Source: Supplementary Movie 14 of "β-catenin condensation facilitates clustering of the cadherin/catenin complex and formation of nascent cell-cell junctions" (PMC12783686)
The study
The authors test whether the structurally disordered ends of β-catenin, a core part of the cadherin cell-cell adhesion complex, affect how the complex is organised and how cells make contacts. They use purified proteins and cultured cells carrying normal or mutated β-catenin.

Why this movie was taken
It is one of a set comparing normal and mutant β-catenin in cells meeting for the first time. MDCK (dog kidney epithelial) cells lacking their own β-catenin were given mScarlet-tagged β-catenin nIDR*, in which the aromatic amino acids of the N-terminal disordered region are mutated. Cells were seeded sparsely as single cells on collagen-coated glass and imaged live on a spinning disc confocal. The only signal is mScarlet-β-catenin, shown in a Fire colour scale that codes intensity. Single panel. The printed clock (h:min:s) runs from 00:00:00 to 02:39:00 over 54 frames, about 3 min apart; the authors define zero as initial contact. Scale bar 10 µm.

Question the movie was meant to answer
How do the cells and their mutant β-catenin signal behave over time where neighbouring cells meet?

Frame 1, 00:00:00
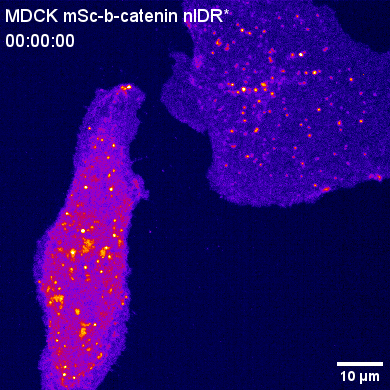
These are two MDCK epithelial cells about to build an adhesion from scratch. In epithelia, E-cadherins on facing membranes bind each other. Inside the cell, β-catenin holds the cadherin tail and recruits α-catenin, which couples the complex to actin. Normally, exploratory lamellipodia touch, cadherin-catenin complexes cluster there, and actin remodelling widens the contact into a junction. Here the tagged β-catenin replaces the cell's own but lacks the aromatic residues of its N-terminal disordered tail. The movie therefore asks whether cells that depend on this mutant can still gather the complex where they meet and expand and hold a contact.

At the clock's zero the cells have not visibly joined: roughly 4 µm of bare substrate separates them in this optical plane, and neither has a junctional band of β-catenin. The broadly spread cell extends a thin lamellipodial lobe toward the elongated cell, which has a small ruffle and fine processes on its facing flank. Both carry diffuse β-catenin plus many puncta, probably vesicles carrying cadherin-catenin complexes, though protein clusters are possible. The elongated cell has more signal, from higher expression or greater thickness. A bright β-catenin cluster sits at its tip without any neighbour touching it there.

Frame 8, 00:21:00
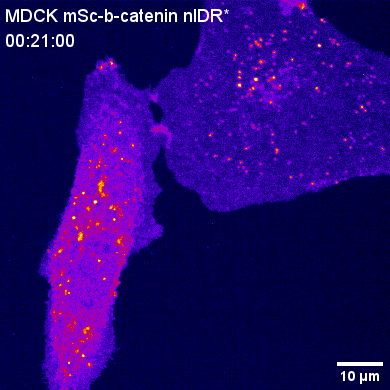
The two cells have now met and begun to gather mutant β-catenin at the contact, but they are joined only at separate points. Both advanced: the broad cell's lobe widened into a full lamellipodial front while the elongated cell pushed a lamellipodium from its flank. They visibly touch by 12 minutes, where β-catenin is slightly raised at the meeting edges. The contact then lengthened with gaps, and at 18 minutes a broader β-catenin patch appeared, before the cells were left joined by two narrow bridges around a hole about 5 µm long.

The lower bridge holds a compact β-catenin band curving along the broad cell's edge, so the mutant can still accumulate at contacts. Overlapping lamellipodia could add to the 18-minute patch. Probably cadherin-rich spots hold while the weakly adherent membrane between them retracts. Such patchiness is common in early contacts, so it cannot yet be blamed on the mutation. The elongated cell's brightest edge cluster remains at its free tip.

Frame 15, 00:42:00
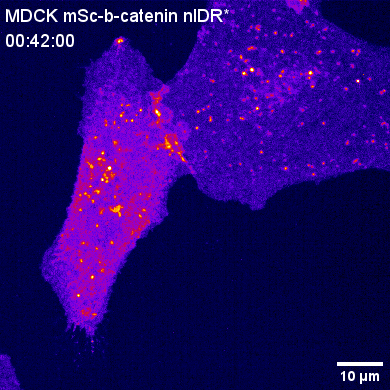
The two cells first lose and then rebuild a long contact, and mutant β-catenin becomes strongly concentrated along the part that holds. By 24 minutes the broad cell's lamellipodium surges against its neighbour's flank, so the cells abut over about 25 µm apart from a narrow upper slit. β-Catenin is raised only on the upper stretch. By 27 minutes the broad cell's front has recoiled several micrometres from the weakly enriched lower stretch, reopening a gap, while the enriched stretch stays attached. Touching membranes alone therefore did not hold; probably adhesion survives where enough cadherin-catenin complexes have gathered.

The remaining lower gaps are nearly closed by 30 minutes. A broad β-catenin patch then gives way by 36 minutes to brighter, narrower strands, and by 42 minutes the contact is largely continuous and about 20 µm long, with two main clusters and a weaker stretch between. The elongated cell's lamella appears to overlap its neighbour there, adding some signal, but overlap alone would not explain the sharp strands, which probably mark complexes aligned with actin bundles.

Meanwhile the elongated cell pulls in its far end, fastest after 36 minutes, leaving retraction fibres on the collagen. Its opposite tip advances about 5 µm, so it is shortening and shifting, probably through actomyosin contraction and release of rear adhesions. Whether the contact drives this cannot be told from β-catenin alone.

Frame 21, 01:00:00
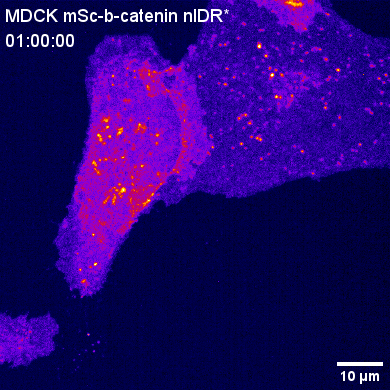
The two cells are extending their contact, but mutant β-catenin along it becomes less concentrated. By 45 minutes the separate clusters had merged into a nearly continuous bright arc; from about 54 minutes the arc weakens, ending as a fainter, more diffuse band. Internal puncta stay bright, so bleaching alone is an unlikely cause. The complexes may be spreading over a longer contact, or being internalised or dispersed.

The elongated cell's lamella overlaps its neighbour several micrometres beyond the arc, which probably follows the broad cell's margin or a junction beneath the overlap. The broad cell meanwhile pushes a lobe along the elongated cell's lower flank, closing the notch there.

The elongated cell's rear retracts about 8 µm, half of it in the first three minutes, leaving β-catenin-positive remnants on the collagen. Its bright free-tip cluster disappears by 54 minutes as the tip flattens into a lamellipodium. A third cell advances toward the retreating rear, without contact yet, and a β-catenin-rich region intensifies at the broad cell's far border, probably another cell contact.

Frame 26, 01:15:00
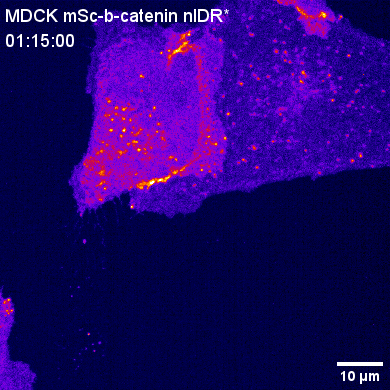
The pair's contact is lengthening at both ends, and mutant β-catenin now concentrates at those ends instead of along the whole junction. From about 66 minutes it tightens into bright strands at the upper end; slightly later a sharp band forms at the lower end, where the broad cell's lobe advances about 6 µm along its neighbour. The middle stays broad and weaker, so the earlier fading was not general loss of complexes. In wild-type MDCK contacts, actomyosin at the ends drives expansion. The same is probably happening here, but actin and myosin are unlabelled.

The elongated cell's rear retracts about 18 µm, fastest after 69 minutes, leaving retraction fibres and β-catenin-positive remnants. The cell becomes compact and quadrilateral while its lamella advances over its neighbour and closes the upper notch. The shortening probably reflects contraction with adhesion release.

The third cell withdraws its process without touching, with β-catenin puncta at the retreating edge.

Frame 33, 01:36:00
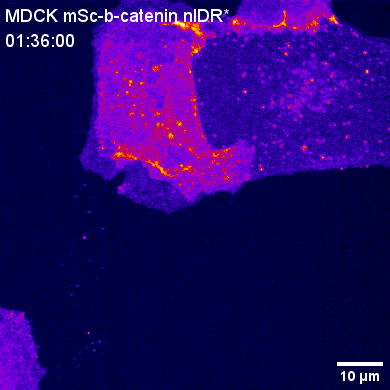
The pair is reshaping its contact: the compact cell keeps its hold at both ends while withdrawing the membrane between them. Its lamella over the neighbour retracts about 6 µm at mid-contact, mostly between 1:21 and 1:30, leaving a smooth, concave margin thinly lined with mutant β-catenin. The curve suggests a contractile edge pulled taut between anchored ends, though actin is unlabelled. β-Catenin clusters at the upper end, while a lower lobe rich in puncta advances about 6 µm along the broad cell. A brighter zone spreading inside the compact cell suggests the broad cell's lamella now underlies it, so overlap has reversed rather than the contact been lost.

The lower β-catenin band persists, moving with the compact cell as its rear corner retracts about 10 µm by 1:24; that corner later puts out a small new lamella.

Another cell advances over the broad cell's far border with a lengthening β-catenin band, supporting the contact inferred earlier. The third cell re-spreads, still without touching.

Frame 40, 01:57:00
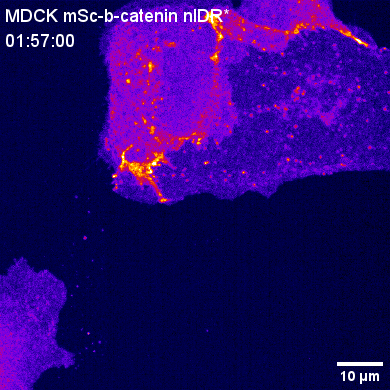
The pair briefly compacts its overlap into a narrow junction, but its lower end then breaks up. The compact cell withdraws its lower lobe by about 12 µm, mostly between 1:42 and 1:48, while the overlap zone narrows and mutant β-catenin gathers into a bright band along the cell's side and base by 1:48 to 1:51. nIDR* β-catenin can therefore still concentrate along a whole contact.

From 1:54 the compact cell's lower corner pulls in about 10 µm, and the band there collapses into a branched, intense cluster with a strand reaching the broad cell's free edge. Adhesive spots probably resist as contractile membrane retracts, crowding complexes into less area. The broad cell stays spread beneath, so no bare gap opens. Meanwhile the compact cell's mid-contact lamella re-advances about 8 µm and the side band weakens.

The broad cell's other contact, with the upper neighbour, makes a straighter junction: by 1:48 to 1:54 it is an almost unbroken, nearly straight β-catenin line close to 30 µm long. Mutant cells can thus draw a contact into a line, but only briefly. By 1:57 the neighbour's lamellipodium has pushed past the line, which bends and is sharp only at its far end. In the study's two wild-type companion movies, a line once formed stays recognisable as the cells overlap, so these break-ups fit weaker junction maintenance without proving it. The third cell advances about 10 µm, still without contact.

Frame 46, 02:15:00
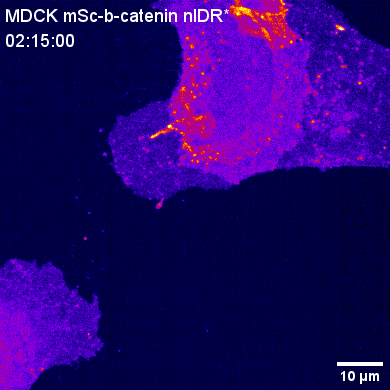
The compact cell is crawling across the broad cell, and their old lower contact is being pulled out into trailing tethers. Its leading lamella and rear edge both move about 15 µm over the neighbour, exposing the broad cell's lobe, which re-spreads from 2:03.

By 2:00 the strand to the broad cell's margin has gone, leaving a β-catenin-positive bead there, while the branched cluster condenses into an intense spot. This is drawn into two prongs by 2:09; one is lost after 2:12, leaving a roughly 5 µm strand pointing rearward. That alignment suggests the remaining nIDR* adhesion is under tension, though retraction fibres could look similar. The side band also fades, so β-catenin concentrates at few sites although the overlap is extensive.

The upper neighbour withdraws its far flank by about 10 µm, leaving an isolated β-catenin spot on the broad cell. Signal intensifies where it now probably meets or overlaps the compact cell. The third cell advances 6–8 µm, still without touching.

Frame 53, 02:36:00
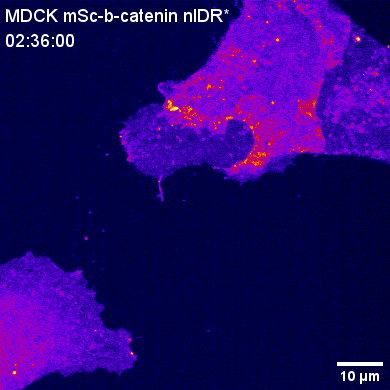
The compact cell keeps moving across the broad cell, and its trailing edge becomes a concave margin pulled between two persistent corners. The rearward strand swings toward the upper corner, still stands out there at about 5 µm long at 2:27, and shortens into a compact cluster by 2:33. Over the whole interval the mid-rear retreats about 15 µm while that corner shifts only a few micrometres, as expected if adhesion pins it against contractile pull. Mutant β-catenin collects along this margin, forming a thin, almost continuous band by 2:33, so nIDR* can still assemble a line late on. By 2:36 the band is patchy, with the upper corner brightest, probably because adhesion and tension rearrange faster than the line can stabilise.

At the cell's leading side, the lower corner advances about 10 µm, with modest β-catenin enrichment along the edge. The intense upper-neighbour contact shrinks and leaves the field, so its loss cannot be distinguished from displacement. The broad cell's lobe retracts about 5 µm below, stretching a thin retraction fibre. The third cell extends about 8 µm, still without contact.

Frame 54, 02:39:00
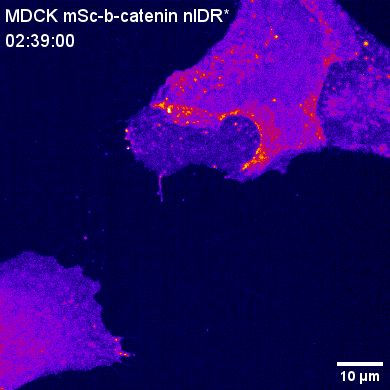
The compact cell re-anchors its rear while still moving off the broad cell's lobe, and the trailing margin regains a nearly continuous line of mutant β-catenin. The mid-rear retreats only 1–2 µm. The lower corner draws in about 3 µm with β-catenin crowded at its tip, while the upper corner pushes out a similar distance and its bright cluster spreads into a short strand. The smooth, rounded margin between them is consistent with continued tension, probably from actomyosin. The patchy band of 2:36 was therefore a passing state.

The broad cell's exposed lobe pulls in 1–2 µm at its free edge, concentrating β-catenin puncta there without a neighbour. The third cell's leading lobe also withdraws about 3 µm, so it never makes contact.

Over the movie, nIDR* β-catenin repeatedly gathers at contacts and the pair stays together, but these bands keep remodelling as one cell slides over the other. Whether that reflects the mutation requires the wild-type comparison.

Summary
Epithelial cells build junctions when facing E-cadherins bind and β-catenin, through α-catenin, links them to actin. Here, MDCK cells relying on aromatic-mutant nIDR* β-catenin touch visibly by 0:12 and are joined by two narrow bridges at 0:21. At 0:24 they abut over about 25 µm, but the stretch lacking enriched β-catenin peels apart by 0:27; a largely continuous contact about 20 µm long follows by 0:42. β-Catenin forms a bright arc from about 0:45, fades after 0:54, then concentrates at the contact's ends by 1:15. Meanwhile the elongated cell pulls in its rear and becomes compact, probably through actomyosin contraction and adhesion release. Its contact forms a concave margin by 1:36, gathers β-catenin into a bright band by 1:48 to 1:51, and collapses into an intense cluster from 1:54. The compact cell then slides across its neighbour, drawing adhesions into a strand by 2:15. By 2:39 its trailing margin carries a nearly continuous β-catenin line between bright corners. The pair never separates, while a third cell approaches without touching.

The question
Where the cells meet, nIDR* β-catenin accumulates, so the mutation does not abolish recruitment or contact formation (0:42). The enrichment is uneven and short-lived: it gathers at ends and corners (1:36), condenses into strands (2:15) and re-forms along a retreating margin (2:39). The pair never settles into a stable, straight junction. The broad cell and its upper neighbour do draw a nearly straight line close to 30 µm long, but it lasts only minutes before bending (1:48 to 1:57). In the study's two wild-type companion movies, cells also touch at about 0:09 to 0:12 and also overlap, but a continuous line forms by roughly 0:27 to 0:36 and stays recognisable until those films end. This fits the authors' description of clustering defects and failure to form a linear junction. Bright ends alone are not a defect: E-cadherin also accumulates at the edges of growing wild-type MDCK junctions (PMC6756789). Overlap adds signal in one optical plane, and a few cells cannot establish how often the failure occurs.

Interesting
First, the compact cell slides over its neighbour instead of stopping at contact (1:57 to 2:39). Wild-type companions overlap too, so overlap itself is not the defect; the difference may be a junction too weakly coupled to actin to hold its line. The sliding is clear; its cause is uncertain. Z-stacks with labelled actin, comparing many wild-type and mutant pairs, would test this.

Second, β-catenin clusters at edges without a visible neighbour: the elongated cell's tip (0:00, 0:42) and the third cell's tip (2:39). Another movie of the study shows wild-type β-catenin clusters at the free membrane of HCT116 cells, so such clusters need not come from the mutation. Here they could be unpaired cadherin clusters or membrane folds. Co-imaging E-cadherin and a membrane dye, then blocking trans-binding, would separate these.

Third, retreating cells leave β-catenin-positive remnants on collagen, some still present at 2:39. They may be broken retraction fibres or migrasomes, removing complexes from the cell. Their presence is clear; their identity is a guess. Membrane and tetraspanin-4 labelling, E-cadherin staining and electron microscopy could identify them.

